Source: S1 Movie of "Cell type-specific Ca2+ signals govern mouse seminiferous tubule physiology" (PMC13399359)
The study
The authors image calcium in the cells that build the mouse seminiferous tubule (peritubular cells lining the tubule, Sertoli cells and germ cells), in acute tubule slices and in anaesthetised animals, and ask which mechanisms and hormones control it.

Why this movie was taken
It belongs to the first, descriptive part. A tubule from an adult wild-type C57BL/6 male was bulk-loaded with the calcium dye Cal-520/AM, which is not targeted to one cell type. No stimulus or drug is described for this movie. It opens with a greyscale transmitted-light view, then shows semi-confocal fluorescence in pseudocolour (inferno map: dark purple = low, yellow-white = high relative calcium). Dotted outlines *1 and *2 mark two regions; traces #1 and #2 below appear to plot their signal (vertical bar 20 a.u.). Playback is labelled 20x; slices were generally imaged at 1–2 Hz. No clock is printed. Scale bar 50 µm.

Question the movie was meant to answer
Without experimental stimulation, does calcium change in cells of the tubule, and if so where and with what time course?

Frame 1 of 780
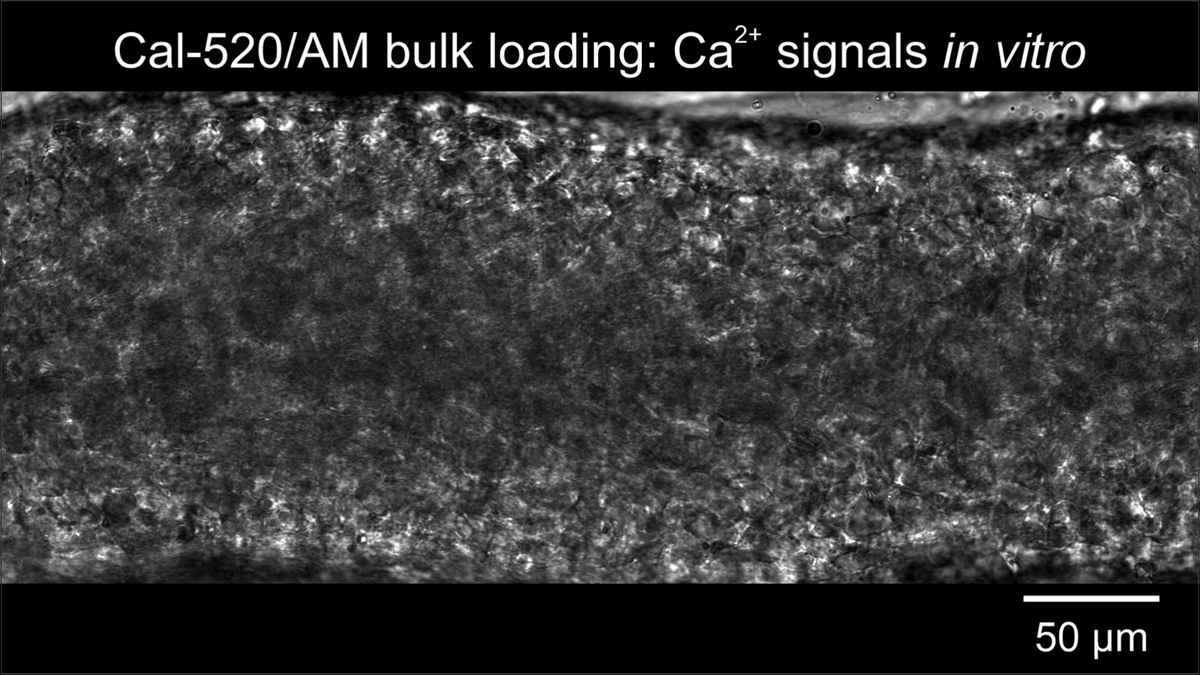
The seminiferous tubule is the sperm-producing unit of the testis, and here a length of it lies intact from one wall to the other, roughly 165 µm across. Flattened peritubular cells, smooth-muscle-like in the mouse, wrap it; their calcium-driven contractions are known to move sperm and fluid along, and can arise spontaneously in living animals (PMC7840184). Inside, Sertoli cells span the epithelium from basement membrane to lumen, anchoring and feeding germ cells that mature as they move inward. Calcium is thought to serve signalling in Sertoli and germ cells too.

The tissue looks structurally preserved: the wall is continuous where it meets the bath, and rounded, tightly packed profiles just beneath it, some roughly 10–15 µm wide, are probably germ cells seated among Sertoli cytoplasm. The core is darker and poorly resolved, most likely because light crosses many cell layers there, so I cannot place the lumen.

This transmitted-light view reports structure, not calcium. The coming Cal-520 signal will show whether unstimulated cells raise their calcium, where and for how long. Because the dye can load any cell type, position and shape will have to suggest which cells respond, and slicing itself could provoke some activity.

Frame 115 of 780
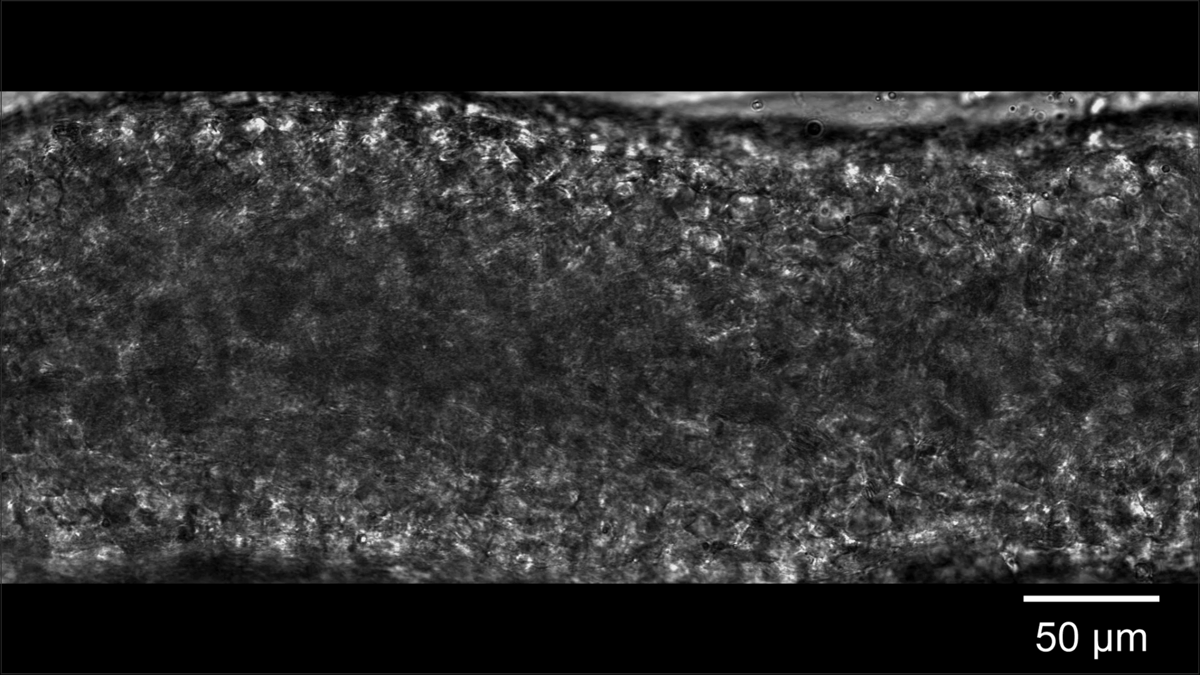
The tubule shows no change over this interval: the wall keeps its contour, and the probable germ cells beneath it stay in place, down to the finest granular texture. Living tissue in a bath would normally show at least slight drift or flicker, so this is probably a single transmitted-light image held on screen as an anatomical reference. The stillness therefore cannot be taken to mean that the peritubular cells are relaxed, and it says nothing about calcium in any cell.

What it does provide is a map for the fluorescence to come. Calcium rises in thin, flat profiles along the wall would point to peritubular cells. Signals in rounded bodies just inside would suggest germ cells, and irregular or branching shapes reaching between them would suggest Sertoli cytoplasm.

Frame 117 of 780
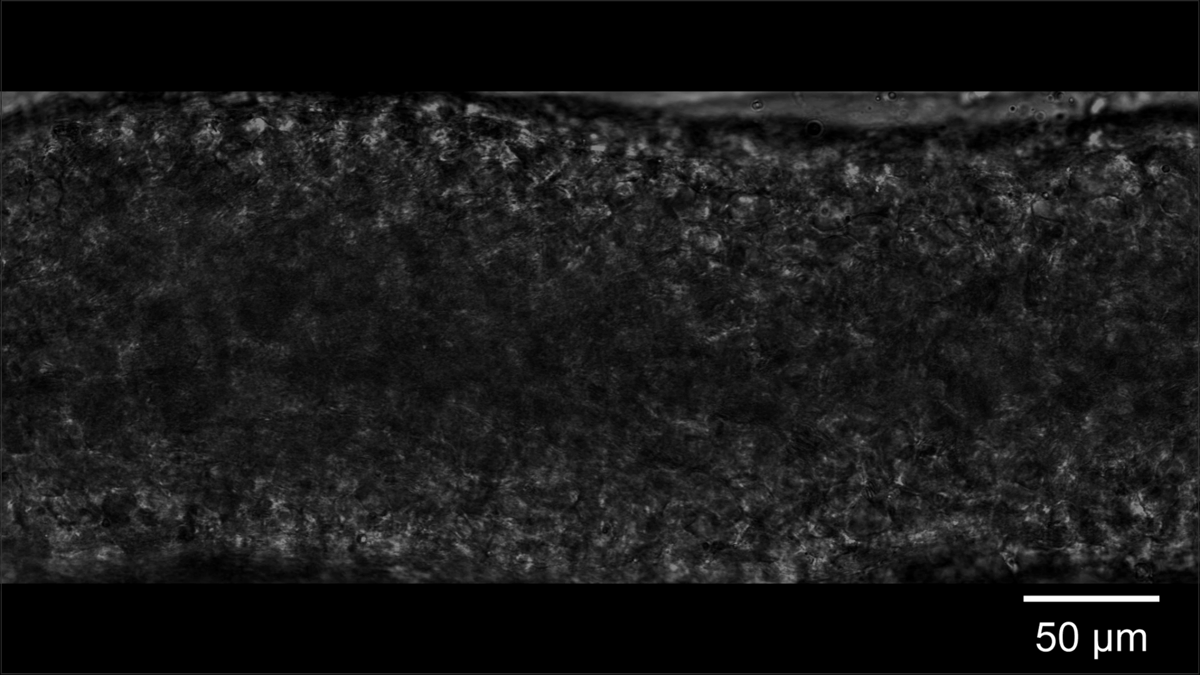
The tubule itself has not changed: the wall keeps its contour, and the probable germ cells and the fine texture around them hold exactly the same positions. Tissue and cell-free bath dim together within two frames, which points to an edited fade from the transmitted-light view toward the fluorescence recording. A response of the cells would not darken the bath as well, and contracting peritubular cells would have shifted or narrowed the wall. The dimming therefore says nothing about calcium, and it supports the earlier reading that this view is a held reference image.

No Cal-520 signal can be made out yet, so whether unstimulated cells are quiet or active remains open. When it appears, resting brightness will need care: it will probably reflect how much dye each cell took up and how deep it lies as well as its calcium. A rise and fall within the same cell will be better evidence of signalling.

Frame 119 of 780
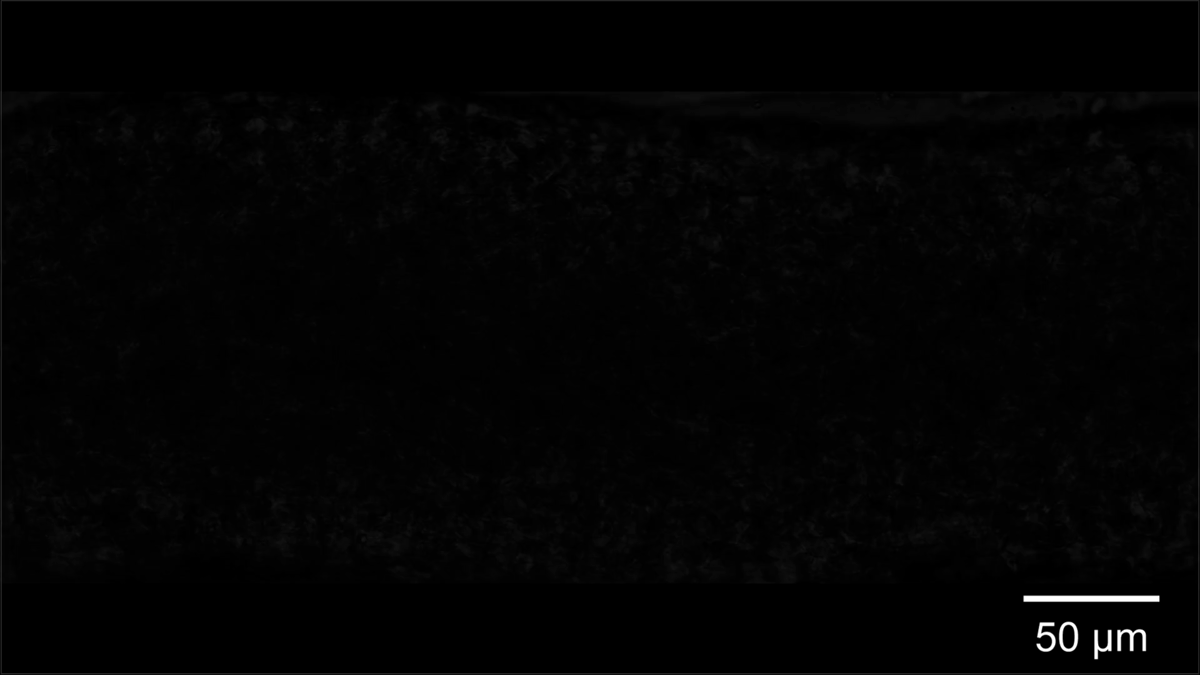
The tubule did not visibly change over these two frames. The wall keeps its outline, and the probable germ cells beneath it remain in the same places while the whole view, bath included, fades almost to black. This completes the edited fade described before, so the loss of light is not a response of the cells: no peritubular contraction or tissue movement accompanies it.

What remains is still the faint transmitted-light texture, with nothing that can be identified as Cal-520 fluorescence. The darkness therefore cannot be read as low calcium in any cell, and whether the unstimulated peritubular, Sertoli or germ cells signal remains untested so far.

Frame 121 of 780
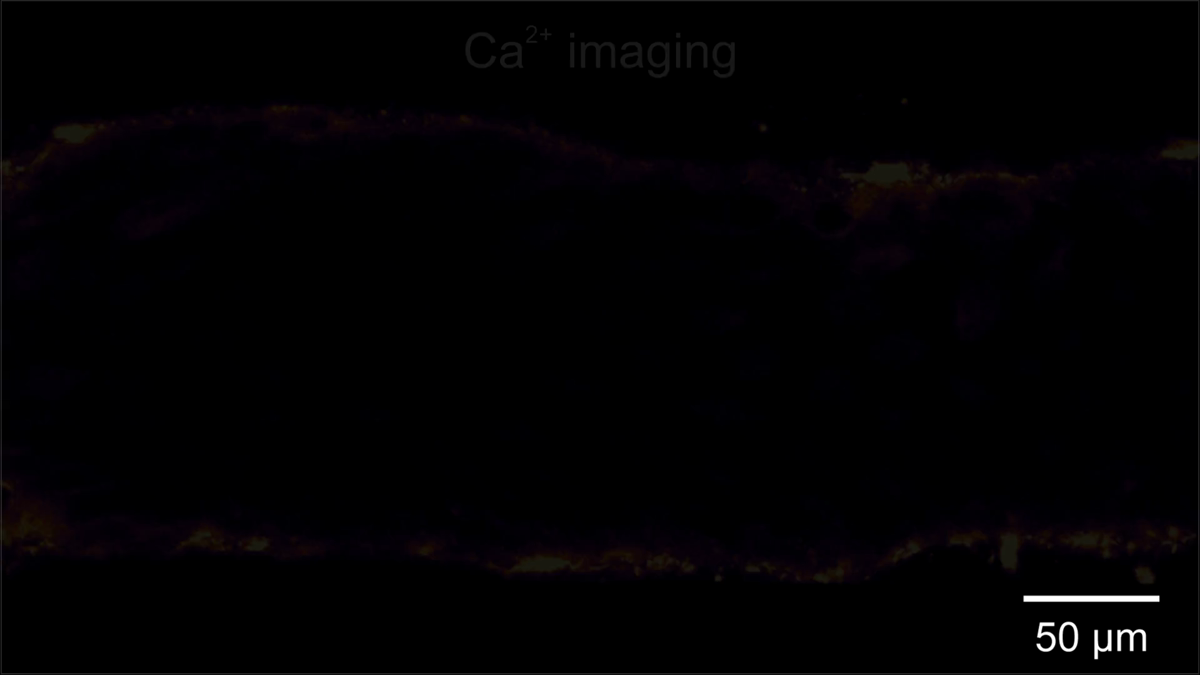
The tubule's outer layer now gives by far the strongest Cal-520 signal: a thin, patchy band follows both walls, while most of the epithelium inside is dim. Its position fits peritubular cells, although the edges of basal Sertoli or germ cells may contribute. This need not mean that resting calcium is higher there, because dye applied from outside reaches the wall first and deeper cells probably load poorly. The brightest compact clumps could be heavily loaded or damaged cells.

Just inside the wall, fluorescent rims surround dark rounded profiles roughly 15 µm across, probably Sertoli cytoplasm wrapping poorly loaded germ cells. Fainter patches of similar size lie deeper, so some inner cells did take up dye.

The abrupt appearance is the edited switch to fluorescence, so no calcium rise is shown yet. The wall's contour also differs from the transmitted-light view, probably through a different focal plane or moment, so my earlier "map" cannot be matched cell by cell, nor the difference read as contraction.

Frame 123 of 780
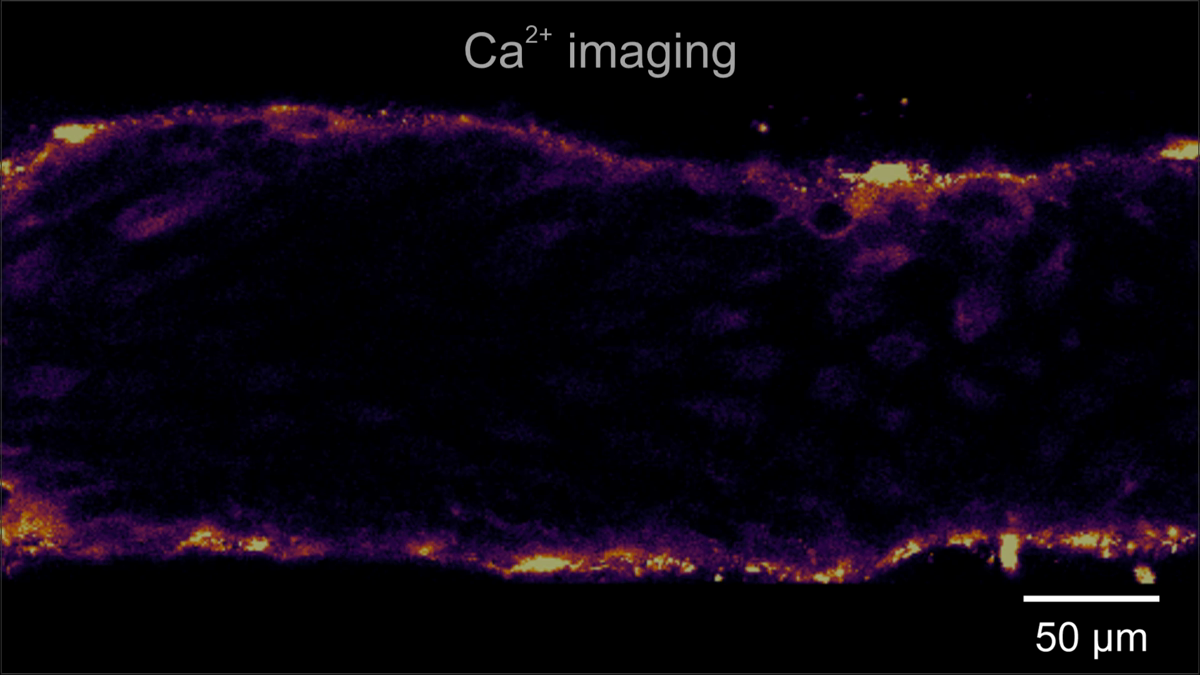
The tubule shows no calcium response over these two frames. The wall and inner cells keep the same relative pattern while everything, caption included, brightens together, so this is the edited fade-in continuing.

The clearer view refines where Cal-520 sits. The wall band is in places about 10 µm thick, more than a flattened peritubular cell would normally span if cut edge-on, so basal Sertoli cytoplasm or germ cells probably contribute, or the wall is cut obliquely. One sharply rimmed, dark round profile beside a very bright wall clump is about 12 µm across. It could be a poorly loaded germ cell enclosed by Sertoli cytoplasm, but a dye-free vacuole is also possible.

Deeper in the epithelium, separate patches roughly 10–20 µm across lie between dark gaps. They are probably individual germ cells that took up some dye, though Sertoli processes cut in cross-section could look similar. These inner cells are dim but detectable, so strong calcium rises there could be seen. None is shown yet.

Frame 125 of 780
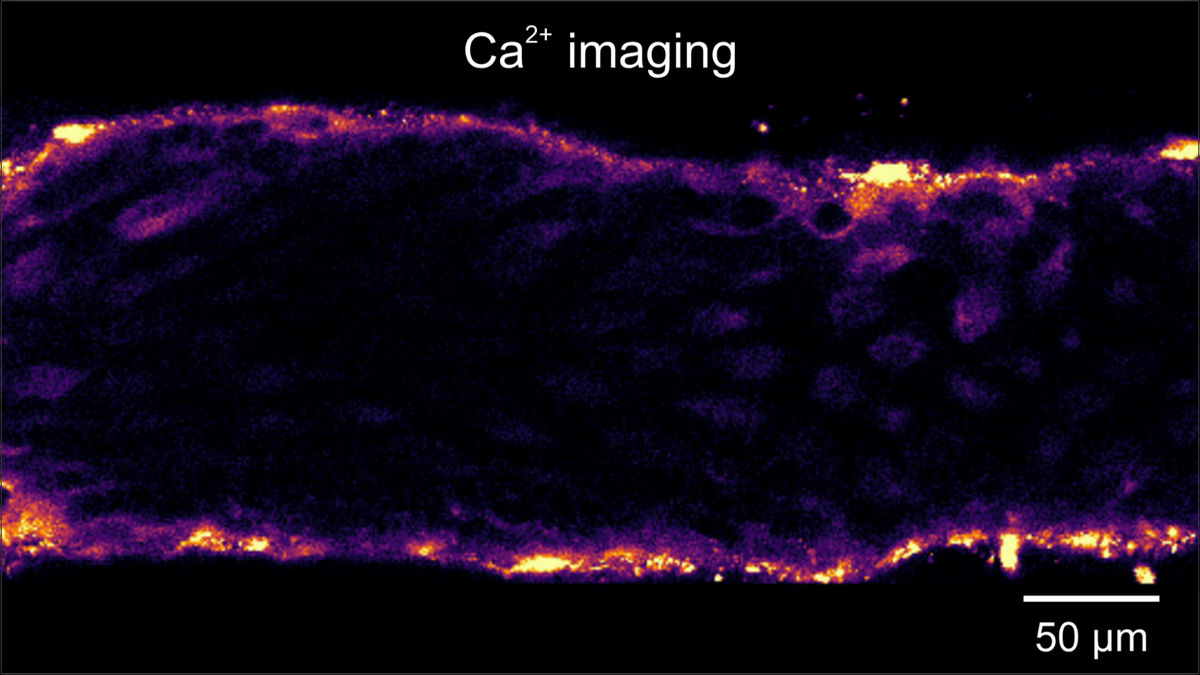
The tubule's cells show no calcium response here. Wall, inner cells and caption brighten by a similar factor and nothing moves, so this is the end of the edited fade-in, and the view can now serve as the unstimulated baseline.

At full brightness, several clumps in the wall reach the top of the display scale. Whether these are heavily loaded, damaged or truly high-calcium cells, a further rise in them could go unseen. The dimmer stretches of wall and the faint inner cells have more room to reveal one.

The inner cells are not all alike. Many are compact patches, probably germ cells, but one profile beneath the wall is drawn out obliquely for roughly 40 µm. That suits Sertoli cytoplasm extending through the epithelium better than a single round germ cell, although neighbouring germ cells blurred together could look similar. Its brightness alone does not show that it is signalling.

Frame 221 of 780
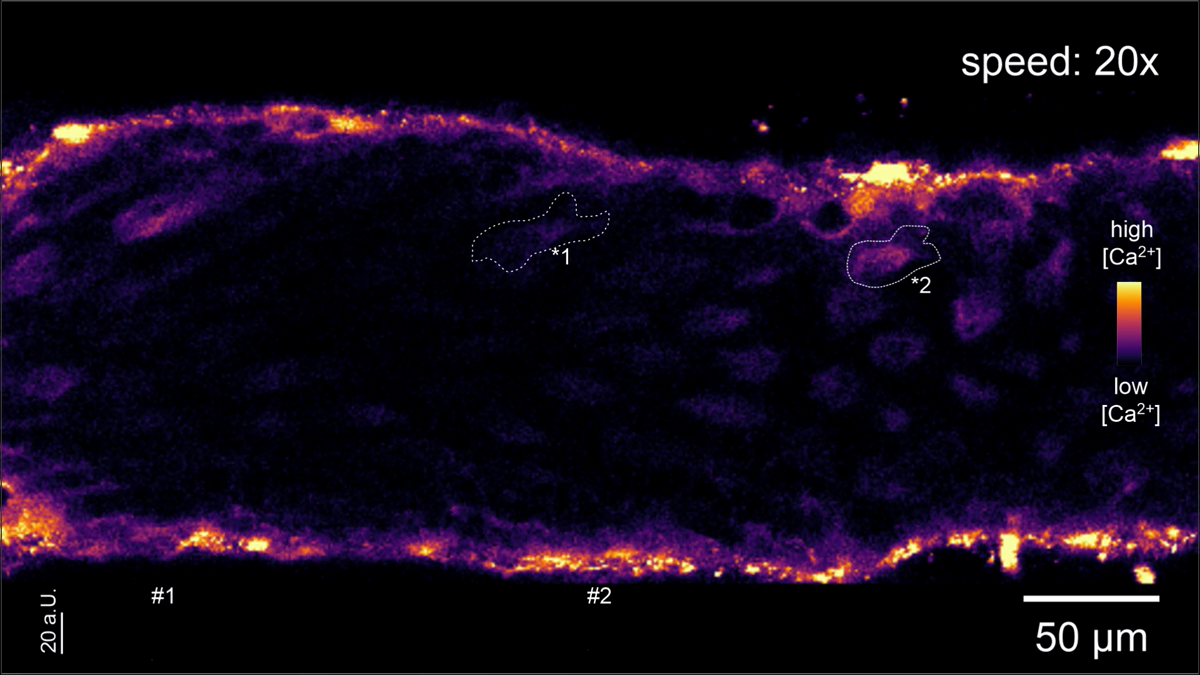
A short stretch of the tubule wall now shows the first local candidate for a spontaneous calcium rise. About 20 µm of the upper wall, left of region *1, has brightened late in this interval, while the wall beside it kept its level. Its place in the thin outer layer suggests a peritubular cell, perhaps one releasing stored calcium or admitting it from outside, though a basal Sertoli process is possible. The wall's contour does not shift, so no contraction accompanies it. On the opposite wall, one saturated clump has become less solid, so at least part of that signal may be calcium that can fall rather than fixed dye load.

The baseline I described was a held frame: its fine noise stayed identical, so the earlier calm was not evidence of quiet cells.

Regions *1 and *2 have not responded, and their traces have barely begun. Their irregular, projecting outlines, about 50 and 35 µm long, fit Sertoli cytoplasm better than single round germ cells.

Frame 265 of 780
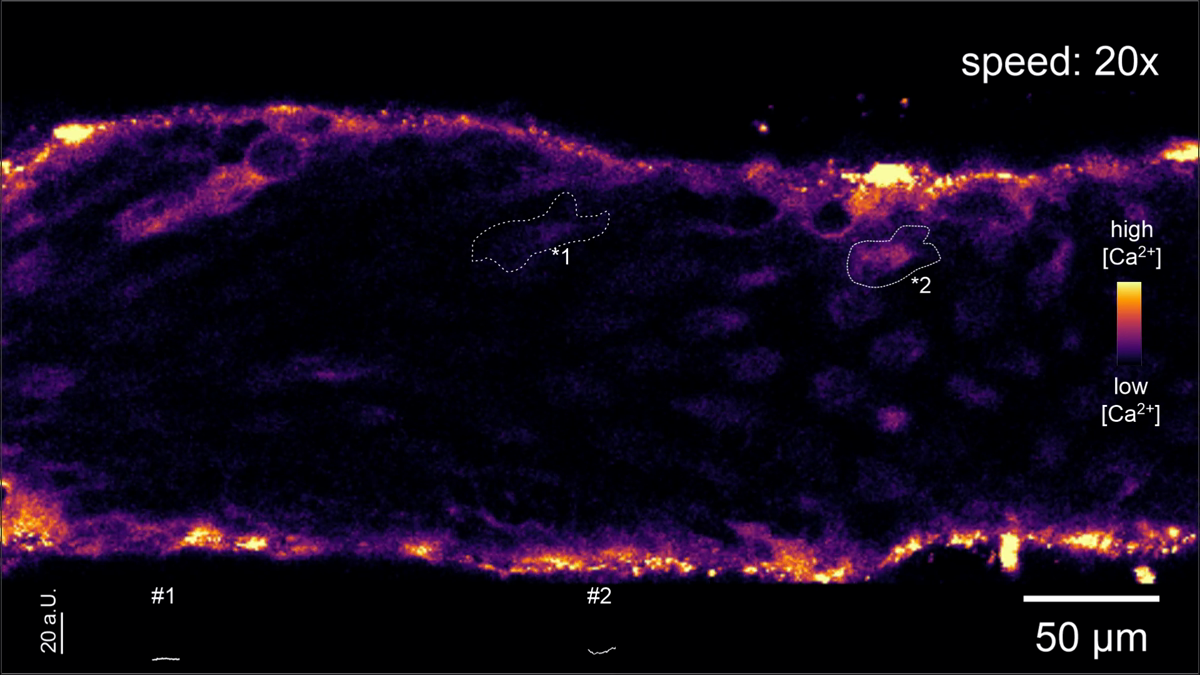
Individual tubule cells are now raising and lowering their calcium without a stimulus, at separate sites and times. The candidate patch in the upper wall stayed bright, then faded by the end, completing a transient that lasted perhaps 20–30 s if playback is 25–30 frames per second. Further left, wall signal rose and fell sooner, briefly outlining a dark round profile. Such local, unsynchronised events suggest that each cell triggers its own release or entry of calcium, rather than one wave crossing the tubule.

The newest rise came quickly, at the end: calcium signal filled the gap between the oblique profile and the wall and lit a rim around a dark body roughly 15 µm across. This fits Sertoli cytoplasm enclosing a germ cell. The oblique profile's inner part barely changed, so it may be a separate cell, weakening my earlier reading of it as one Sertoli process.

A few inner cells also flickered, including a rounded one near region *2 that dimmed, so activity is not confined to the wall. Regions *1 and *2 show no clear transient, and the wall did not contract.

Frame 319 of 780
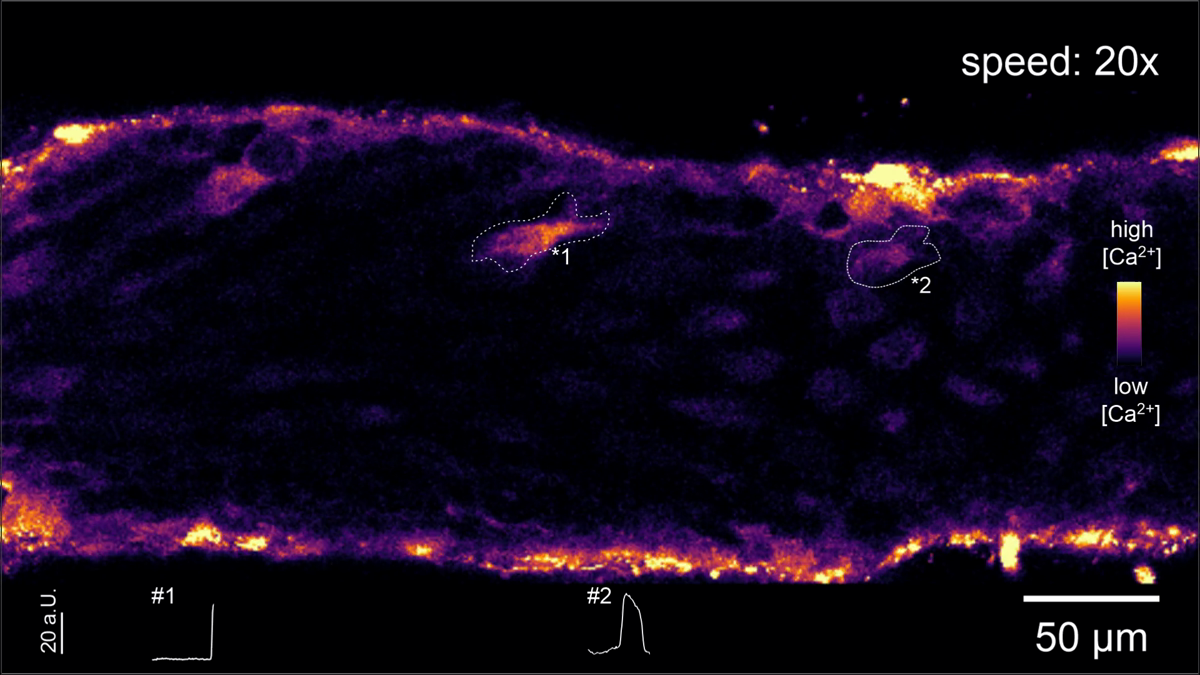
The two outlined cells fire separate, unprompted calcium transients, the clearest so far. Calcium in region *2 crept up, climbed steeply, stayed high while sagging slightly, then dropped almost to its starting level, the main event lasting roughly 27–32 s at the assumed playback rate. That shape suggests rapid release from stores or entry, briefly sustained before pumps clear the calcium. Region *1 stayed flat throughout that event, then jumped by about 26 a.u. within a few seconds and is still high. Its signal fills a drawn-out, tapering body, which fits Sertoli cytoplasm better than a round germ cell but does not prove it.

A cell against the opposite wall fired a pair of transients. Its compact body, about 20 µm wide with an arm reaching inward, had lit just before *2, dimmed partway, flared again 17–21 s after its first onset and is now fading. That form fits a Sertoli cell base with a process, but the crowded wall leaves this uncertain.

A patch of about 20 µm between the always-bright wall clump and *2 saturated 10–12 s after *2's onset, then partly receded. Local signalling is possible, but one sequence could be coincidence. A compact inner cell about 10 µm wide, probably a germ cell, peaked and faded earlier. The oblique profile's inner part dimmed while its wall-side part stayed bright, supporting two cells or compartments. The wall did not visibly contract.

